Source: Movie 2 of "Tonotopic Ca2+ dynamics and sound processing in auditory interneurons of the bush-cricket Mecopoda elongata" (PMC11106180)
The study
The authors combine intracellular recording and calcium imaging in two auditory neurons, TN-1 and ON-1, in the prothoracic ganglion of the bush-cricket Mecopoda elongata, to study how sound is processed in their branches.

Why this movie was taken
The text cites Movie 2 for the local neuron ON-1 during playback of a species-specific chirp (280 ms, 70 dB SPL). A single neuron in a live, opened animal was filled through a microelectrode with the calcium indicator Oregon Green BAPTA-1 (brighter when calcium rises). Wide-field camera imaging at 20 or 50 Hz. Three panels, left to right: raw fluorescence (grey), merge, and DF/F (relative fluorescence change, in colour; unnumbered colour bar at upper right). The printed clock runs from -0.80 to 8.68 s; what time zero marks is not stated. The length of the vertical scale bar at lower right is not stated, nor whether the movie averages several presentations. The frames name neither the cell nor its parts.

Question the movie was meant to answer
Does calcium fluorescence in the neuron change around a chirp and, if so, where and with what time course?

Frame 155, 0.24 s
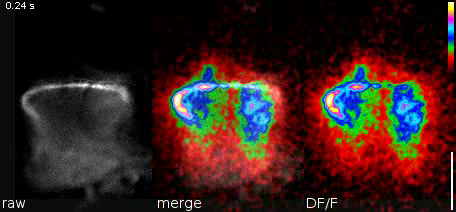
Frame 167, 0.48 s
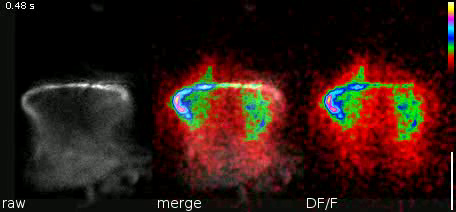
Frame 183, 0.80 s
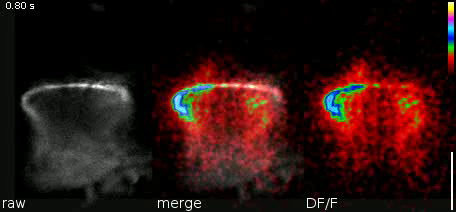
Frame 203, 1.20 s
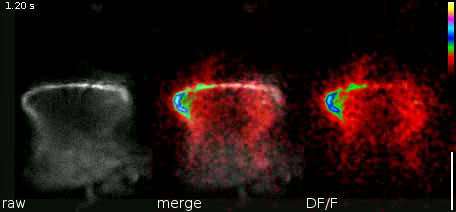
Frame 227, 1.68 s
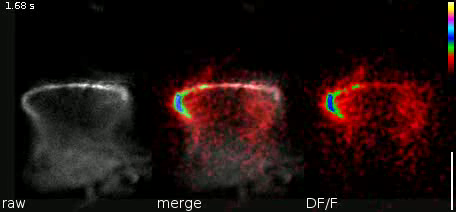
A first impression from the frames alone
One bend of the main neurite keeps its calcium for seconds after the rest of the cell has recovered. Seen: from 0.24 s the strongest DF/F shrinks to a crescent on this bend and remains visible to about 8 s. The notes' raw readings give nearly half of peak gain at 1.20 s against about a fifth in the leading arbor, and almost a fifth at 5.00 s. The adjoining arch looks similarly thick and had a similar peak raw gain, yet recovers sooner. Known: clearance depends on surface-to-volume ratio, pumps, buffers and the dye itself. Inferred: volume alone does not explain a local focus. Weak pumping, strong buffering, release from stores, a waning inflow near a spike-initiating zone, or dye saturation hiding a larger load could. If the cause is cellular, this is a local short-term record of recent sound.

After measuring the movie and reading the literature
Slowest calcium recovery at the putative spike-start zone
After a chirp, one bend of this hearing neuron, where its nerve impulses are thought to start, keeps raised calcium for seconds longer than the fine branches, and the paper already measures, names and discusses this.

First, what is missing: nothing in the movie or paper locates where spikes start, measures the neurite's true thickness, blocks pumps or stores, or repeats the chirp in this species with a low-affinity dye. The cause of the slow recovery is untested.

ON-1 is a local auditory neuron with dendrites on one side, an arching neurite and axonal branches on the other. After a chirp, calcium rises throughout. The first reader noticed that one bend, with the top of the limb beneath it, stays bright for seconds.

In this one averaged recording (1 of 1 ON-1 chirp movies) that is correct. The bend keeps 45% of its raw peak gain at 1.2 s and 17% at 5 s, against 36% and 10% in the adjoining arch, 29% and 6% in the dendritic field and 22% and 4% in the axonal arbor. It returns to baseline by 8.6 s. Drift is at most 0.2 pixel and clipped pixels lie elsewhere. Pixels matched for peak gain still recover more slowly at the bend than in the arch, in four of four bins.

One check went against a bend-only focus. After subtracting nearby out-of-focus light, the middle arch keeps 60% at 1.2 s and 23% at 5 s, close to the bend's 63% and 28%; the left arch remains faster at 14%. So bend against fine branches is firm, while bend against the rest of the neurite is less so. The second ON-1 movie, with short tones, shows no bend focus, but only one of four tones gave a usable signal there.

The finding is not new. The paper marks this bend as the putative spike-generating zone, plots its slow trace and reports decay constants of 1.9 s against 1.2 s in dendrites and 0.7 s in axon, in three animals, citing this movie. It recurs when the opposite ear is cooled, and the signal vanishes when the neuron's own input ear is cooled. The Discussion says the slowest decrease always occurred there, as in the field cricket, calls the cause unclear, and suggests volume or surface area.

The interpretation is partly supported. The spike-zone idea matches the authors' view, but the claim that volume cannot explain a local focus is not established. Ongoing firing is unlikely: a separate example recording is silent after the chirp. The memory idea echoes the paper's suggestion that calcium there may dampen spiking. Yet masking of a second chirp is nearly gone by one second (N = 4), while almost half the calcium signal remains.

What the movie adds is the end of the published decay, from about 4.5 to 8 s, in one cell.

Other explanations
1. Larger volume or lower surface-to-volume (authors' suggestion). For: thick processes meet there in Fig. 3b, and after haze subtraction the thick middle arch is also slow. Against: no true diameter; my widths (6-12 px bend, 4-7 px arch) are oblique and blurred. About 0.45 as main cause.
2. Weak extrusion, strong buffering or store release. Untested, not excluded. About 0.3.
3. OGB-1 saturation stretching decay where calcium is highest. For: within the bend the fraction left rises with amplitude (0.41 to 0.48 at 1.2 s), and the paper's largest dF/F and slowest decay coincide. Against: bend pixels stay slower than arch pixels matched for raw gain (4 of 4 bins), although raw gain is not calcium concentration; the authors report similar dynamics with low-affinity dyes in crickets. About 0.15 as main cause.
4. Spiking after the chirp. Against: the representative ON-1 trace is silent after the chirp (Fig. 6c ii), though not simultaneous with imaging. About 0.03.
5. Haze from fast-fading branches making the arch look faster. For: a check, middle arch. Against: left arch still falls to 0.14 at 5 s against 0.28. It probably exaggerates the bend-arch difference; 0.2 that it accounts for most of it.
6. Drift, bleaching, clipping or colour scale: measured and rejected, below 0.03.

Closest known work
PMC11106180 (opened): nearest, and the source itself; same cell type, stimulus, region and slow decay, N = 3. Left as new: only the 4.5-8 s end of the tail, and the haze test showing that the middle arch is also slow, both from one cell. Baden and Hedwig 2007 is cited there as the same finding in cricket ON-1; not opened. PMC6171068 (opened): cricket DBNi1-2, dendritic tau 1.1-1.4 s; expects spike-driven calcium to peak at the spike-generating zone but reports no slow focus in the passages read. PMC4107854 (search result only): diameter shapes dendritic calcium in models.

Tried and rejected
Linear detrending (bend and limb stay slowest); drift and clipping; amplitude as sole cause (matched bins). Not decisive: neurite width; haze subtraction, which weakened the bend-versus-middle-arch contrast; Movie 4, which has too little signal at the bend. TN-1 movies have no matching region marked.

